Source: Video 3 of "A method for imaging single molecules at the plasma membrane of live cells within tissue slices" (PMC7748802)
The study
The authors cut fresh slices of mouse and adult zebrafish heart, label M2 muscarinic acetylcholine receptors with a tight-binding fluorescent ligand (Cy3B-telenzepine), and track single receptors at the plasma membrane of the live tissue by TIRF microscopy.

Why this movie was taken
It is a check on the state of the tissue after preparation, not a single-molecule recording. An adult zebrafish heart was bisected along the axis of its single ventricle with a razor blade in a small cutting block. Labelling was for 1 h at 4°C; the general protocol is 10 nM Cy3B-telenzepine in a modified PBS, in the dark, followed by washes. The slice was then filmed at 23°C. There is a single panel, which looks like a low-magnification colour view in ordinary light; colours are not fluorescent markers, and bright white lines and spots look like surface reflections. The genotype, the medium during filming, frame rate, playback speed and scale are not given, and no clock is printed.

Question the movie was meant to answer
What movement, if any, does the heart slice show after cutting and labelling, and in which parts of it?

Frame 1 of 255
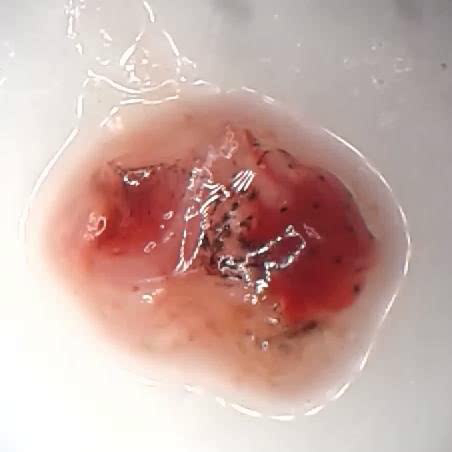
The preparation is half of an adult zebrafish heart, an organ that normally drives blood through one atrium, one thick, spongy ventricle and an elastic outflow chamber, the bulbus arteriosus. Pacemaker cells where the venous inflow meets the atrium fire spontaneously. Excitation then spreads through gap junctions, is delayed at the atrioventricular junction and triggers calcium-driven shortening of the ventricular myocytes. Because this rhythm is generated within the heart, it can outlast removal from the body. M2 receptors are its brake: acetylcholine from the vagus activates Gi, which opens GIRK potassium channels and lowers cAMP. Telenzepine is an antagonist, so bound receptors should not apply that brake.

The movie asks whether cutting and an hour at 4°C have left the myocytes excitable and able to contract, and whether all regions still do so.

In this frame the tissue is cohesive and wet. Deep red areas probably mark blood held in the chambers or between trabeculae, flanked by paler tissue that could be drained muscle, bulbus or connective tissue; I cannot assign chambers confidently. The dark flecks are probably pigment cells. A single frame cannot separate contracted from relaxed muscle, so beating remains untested here.

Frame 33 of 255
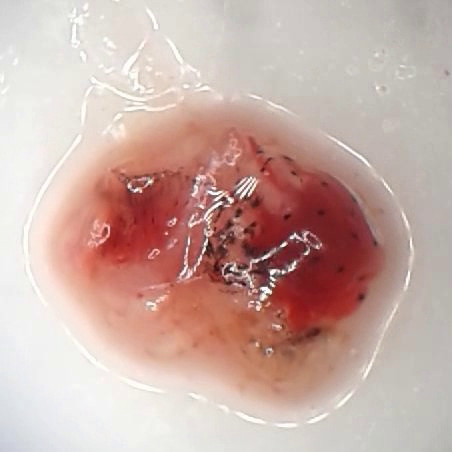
The dark red, sparsely pigmented lobe is moving, while the rest of the slice stays essentially still. Its shoulder sits drawn in at the start, bulges out against the pale rim, holds that fuller shape for most of the interval, then draws in again by this frame. The highlight on its wet surface opens, closes to a point and reopens in step, so the surface is tilting. The slow drift shared by tissue and background cannot account for so local a change.

The simplest reading is relaxation followed by a new contraction: myocytes there depolarise, calcium entry triggers shortening, and the wall pulls inward around trapped blood. That would require surviving membrane potential, calcium handling and ATP supply. The lobe is probably atrium, being blood-filled and apparently thin-walled. The other red region and the pale tissue show no comparable shortening, perhaps because conduction was cut or cells were damaged. One return is not yet proof of a rhythm.

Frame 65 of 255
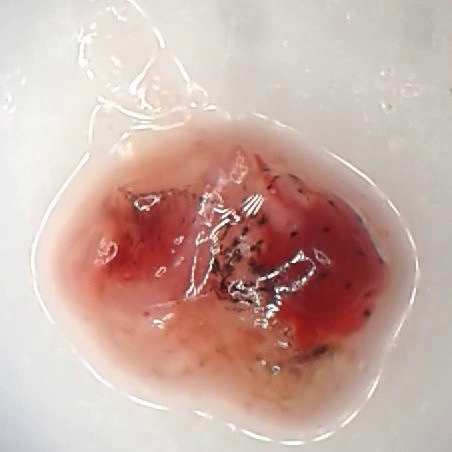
The dark red lobe completes its contraction, relaxes and contracts again, so the single return seen earlier is becoming a repeating beat. The wall is still drawing in at the start and is most shortened near frame 37. It then relaxes to its fuller shape, as the split surface highlight closes to a point, and holds that shape until the shoulder draws in again from about frame 61. Shortening takes about 5 or 6 frames and re-expansion about 8. The two contractions begin 30 frames apart, but without a frame rate this gives no heart rate.

Myocytes must be clearing calcium between beats, in cardiac muscle mainly through SERCA and sodium-calcium exchange, and then re-exciting. Surviving pacemaker cells in or connected to the lobe are the likely source, although ectopic firing from cut-injured cells is possible.

The pale rim or fluid film beside the lobe is pulled in with it, probably passively. The other red region moves only with the slice's drift. It may have lost conduction or contractility, but its stillness alone does not say which.

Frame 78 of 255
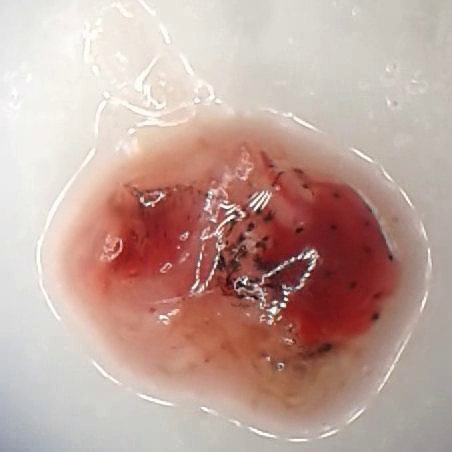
The dark red lobe holds its contraction and then relaxes, so its myocytes are still completing the active phase of the beat and recovering from it. The lobe stays drawn in through about frame 69, begins to loosen by 71, is almost fully expanded by 74 and then changes little. Pigment cells on opposite sides of the lobe move about 10-15% farther apart along several directions, so the wall itself probably lengthens rather than merely shifting or tilting.

Underneath, calcium is probably falling as it is pumped back into the sarcoplasmic reticulum and out of the cells. In adult zebrafish heart slices, blocking calcium release from that store about halves the force, so both routes matter [PMC4418605]. Myosin would then let go of actin, and elastic recoil with returning blood would re-expand the wall. The brief hold fits a calcium transient sustained by the action potential plateau.

The pale rim or fluid film beside the lobe is pushed outward again, probably passively. The other red region shows no beat of its own.

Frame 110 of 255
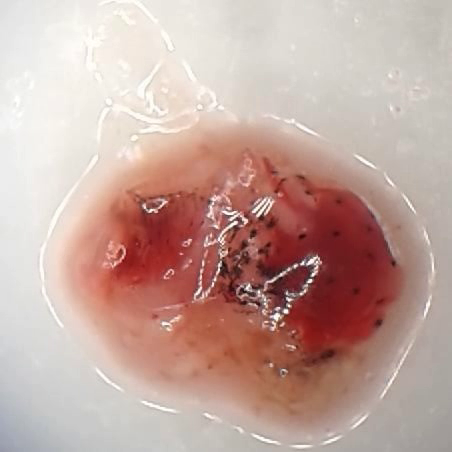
The dark red lobe rests, contracts a third time and relaxes again. Its myocytes have therefore kept the timing of the beat, with contractions still roughly 30 frames apart. The wall stays expanded through frame 89, is drawing in by 94, is most contracted near 99, and has mostly relaxed by 105. By the current frame the shoulder has refilled, and the pigment cells and wet-surface highlight are back in nearly their resting arrangement, so the wall recovers its shape after each beat.

This regularity favours a surviving pacemaker over erratic firing from cut-injured cells, though a steady ectopic source would look the same. During the quiet phase, pacemaker cells probably depolarise slowly through HCN current and calcium-driven sodium-calcium exchange until they trigger the next beat. Telenzepine labelling is evidently compatible with beating, but without an unlabelled control its effect on rate is unknown.

The other red region again shows no contraction of its own, and nearby pale tissue moves only as the lobe tugs it. That stillness has persisted across successive beats, but it does not separate lost conduction from injured or non-contractile tissue.

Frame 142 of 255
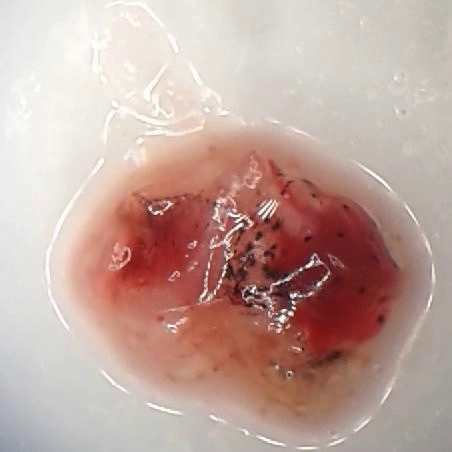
The dark red lobe rests for longer this time, then contracts a fourth time. Its wall stays expanded through frame 131, starts to draw in at about 134, and is still contracted now: the shoulder is flattened and the pigment cell near the lower margin has moved inward relative to the drifting slice.

Contraction began about 41 frames after the previous onset, compared with 30 and 32 before. The rhythm is therefore less regular than I said, assuming an even frame rate. The extra time falls in the quiet phase, which lasts about 28 frames instead of 16-19, so excitation is delayed rather than relaxation slowed. Pacemaker cells are probably depolarising to threshold more slowly, perhaps because of injury or low energy supply. A shifting ectopic source or intermittent conduction delay is also possible, but a simple dropped beat should roughly double the interval. A vagal-type M2 effect is less likely with telenzepine bound, though receptor occupancy is unknown.

The other red region and pale tissue still show no shortening of their own.

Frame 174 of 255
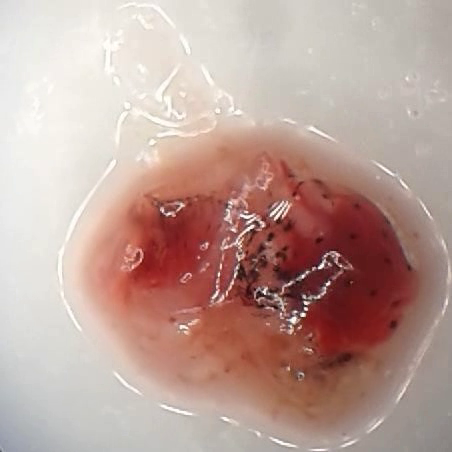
The dark red lobe finishes its fourth contraction, rests, contracts a fifth time and is now relaxing, so its myocytes still recover and re-excite after the delayed beat. Its wall is already expanding at frame 147 and full by 153-158. The shoulder is sharply flattened again at 169, and now it is refilling, with its marginal pigment cells moving apart again.

This contraction began about 29 frames after the last, back at the earlier spacing. A steady decline in energy supply should have lengthened this interval too, so my suggestion that pacemaker cells were slowing for that reason is weaker. Beat-to-beat variation in pacemaker depolarisation or a transient conduction delay now seems more likely, though one normal interval cannot separate them. The delayed contraction itself lasted about as long as the others, roughly 13 frames, so only the wait before it had changed.

The lobe still shortens quickly and expands more slowly, as expected if calcium removal and cross-bridge detachment lag behind calcium release. The other red region shows only shared drift, so the pause has not changed where the slice beats.

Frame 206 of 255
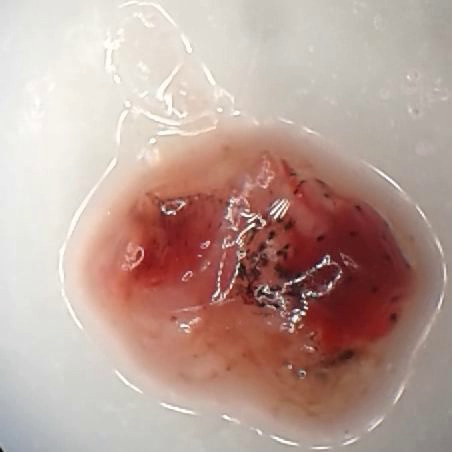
The dark red lobe completes its fifth relaxation, rests and contracts a sixth time, so its pacing source and contractile machinery still work late in the movie. The wall is full by frame 179 and holds its shape through 195, with its pigment cells keeping their spacing, as expected of relaxed myocytes awaiting the next excitation. Shortening starts at about frame 200, in the outer shoulder and the middle surface within about a frame of each other, and by 206 the shoulder is flattened.

This contraction began about 37 frames after the last, so a second long wait has followed the one of 41 frames. Again the extra time lies in the quiet phase, about 24 frames, while the active phase is no longer than usual. The first pause was therefore not an isolated event. Long and normal waits alternate rather than growing steadily, so the pacing source is probably firing irregularly. In zebrafish, isolated pacemaker tissue beats irregularly when slack and more evenly when lightly stretched [PMC8919049], so cutting the heart open may have removed a load that steadies it. That is a guess here, and variable conduction out of the pacing site would look the same.

The other red region again shows no shortening of its own.

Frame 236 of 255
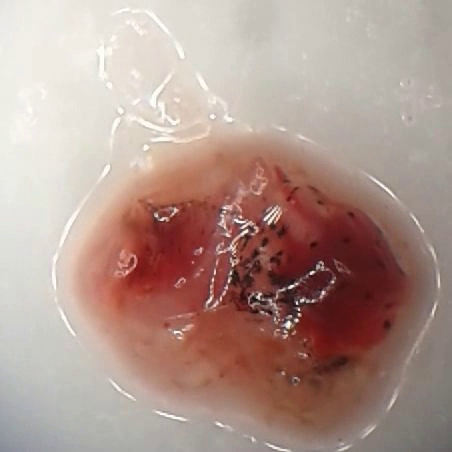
The dark red lobe relaxes from its sixth contraction, rests, then contracts a seventh time, and its pacing source has returned to the usual spacing. Its shoulder is a little over half refilled by frame 211 and its wall is full by 216, staying so through 226. Shortening begins at about 230, and the shoulder is flattened by 236.

This interval is about 30 frames, after one of 37. The source has therefore twice recovered straight after a long wait, which favours irregular firing or a variable conduction delay over progressive slowing of the pacemaker cells. The myocytes themselves respond consistently: pigment cells across the outer wall draw about 12-13% closer in this contraction, as in earlier ones, so contraction has not visibly weakened.

The outer wall leads slightly, and the middle surface follows about one frame later, both while shortening and while recovering. The outer wall may be activated first, or the thinner margin may simply move sooner; motion alone cannot map electrical spread.

The other red region still shows no independent shortening, so the visible beat remains confined to this lobe.

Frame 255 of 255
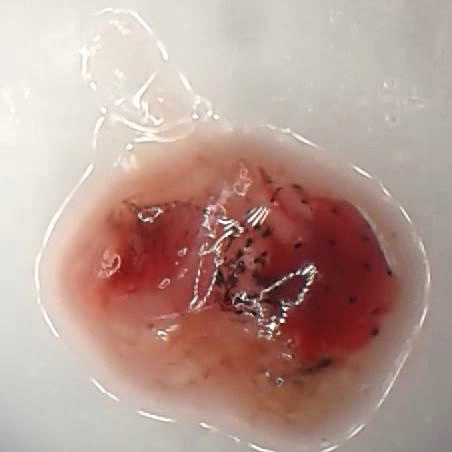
The dark red lobe relaxes from its seventh contraction and then rests, so its myocytes still complete a full recovery as the movie ends. The shoulder is flattened through about frame 239, refills by 242-245 and then changes little. Pigment cells across the lobe finish more than a tenth farther apart than at full contraction, back at their earlier resting spacing, so the wall has lengthened again rather than merely drifted. Calcium removal and cross-bridge detachment therefore probably remain effective, with no sign of the wall becoming locked in contraction.

No eighth contraction appears, but the movie stops 25 frames after the seventh began, sooner than even the shortest interval of about 29, so this says nothing about pacemaker failure.

Across the movie, beating stays within this lobe, probably atrium with its pacing source. Some of the still tissue may be bulbus or connective tissue, which would not be expected to beat this way, while ventricular muscle could be uncoupled, injured or shortening too little to see. Stillness alone does not show that those cells are dead.

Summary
A heart beat begins when pacemaker cells depolarise to threshold. Excitation passes through gap junctions, calcium enters the myocytes and is released inside them, and the wall shortens. Removing that calcium lets it relax. This cycle needs no nerve input, so it can outlast excision. The molecular steps are known from other work; the movie shows only the motion.

One blood-filled, sparsely pigmented lobe, probably atrium, kept this cycle going. It was already drawn in at frame 1, relaxed, then began seven further contractions at about frames 31, 61, 93, 134, 163, 200 and 230. The intervals were about 30, 32, 41, 29, 37 and 30 frames, so the rhythm was irregular, with two long waits. Each contraction lasted about 12-14 frames, shortening faster than it re-expanded, and only the quiet phase varied, from about 16 to 28 frames. Each beat drew pigment cells across the outer wall about 12-13% closer, with no visible weakening. The lobe had relaxed again by frame 245 and rested to the end. The other blood-rich region showed no visible shortening, and the pale rim and tissue beside the lobe moved only as it tugged them. Without a frame rate, none of this gives a heart rate.

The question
The movie answers the question partly. It clearly shows that the slice beats repeatedly after cutting and labelling, and that visible beating is confined to one lobe. The best evidence is the drawn-in shoulder at frames 37, 65, 99, 142, 169, 206 and 236, against the full wall at frames 55, 89, 131, 158, 195, 226 and 255. Pigment cells on that wall move apart and together in several directions, so it changes length beyond the slice's drift.

It does not establish which chamber beats, at what rate, or why the rest is still. Shortening too small to see remains possible, and without an unlabelled or uncut control, the effects of telenzepine, cold and cutting cannot be separated.

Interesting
1. Two intervals (frames 93-134 and 163-200) were longer, each followed at once by a normal one, with all the extra time in the quiet phase. Pacemaker firing may have been irregular, or conduction out of the pacing site variable. Isolated zebrafish pacemaker tissue beats irregularly when slack and more evenly when stretched [PMC8919049], so opening the heart could be the cause. I am confident of the uneven intervals, assuming even frame timing, but unsure of the cause. Long timed recordings with voltage imaging, with and without light stretch, would test this; comparing unlabelled slices, with and without carbachol, would test M2 involvement.

2. Most of the slice never visibly followed the beating lobe: landmarks in the other red region moved by no more than about 2% of the largest movement in the lobe. Ventricular muscle could be uncoupled, injured or shortening imperceptibly, and some tissue may be bulbus. I am confident of the stillness at this resolution, not of its cause. Calcium imaging with local electrical pacing, plus chamber-marker staining, would show which cells remain excitable.

3. The lobe's outer wall shortened about one frame before its middle, on average over the seven beats, and the middle was also slightly later to recover. The outer wall may be activated earlier, or it may move more freely. I am moderately confident of the order and not of its cause, because the lag is close to the frame spacing. Simultaneous fast voltage and strain mapping would separate the two.

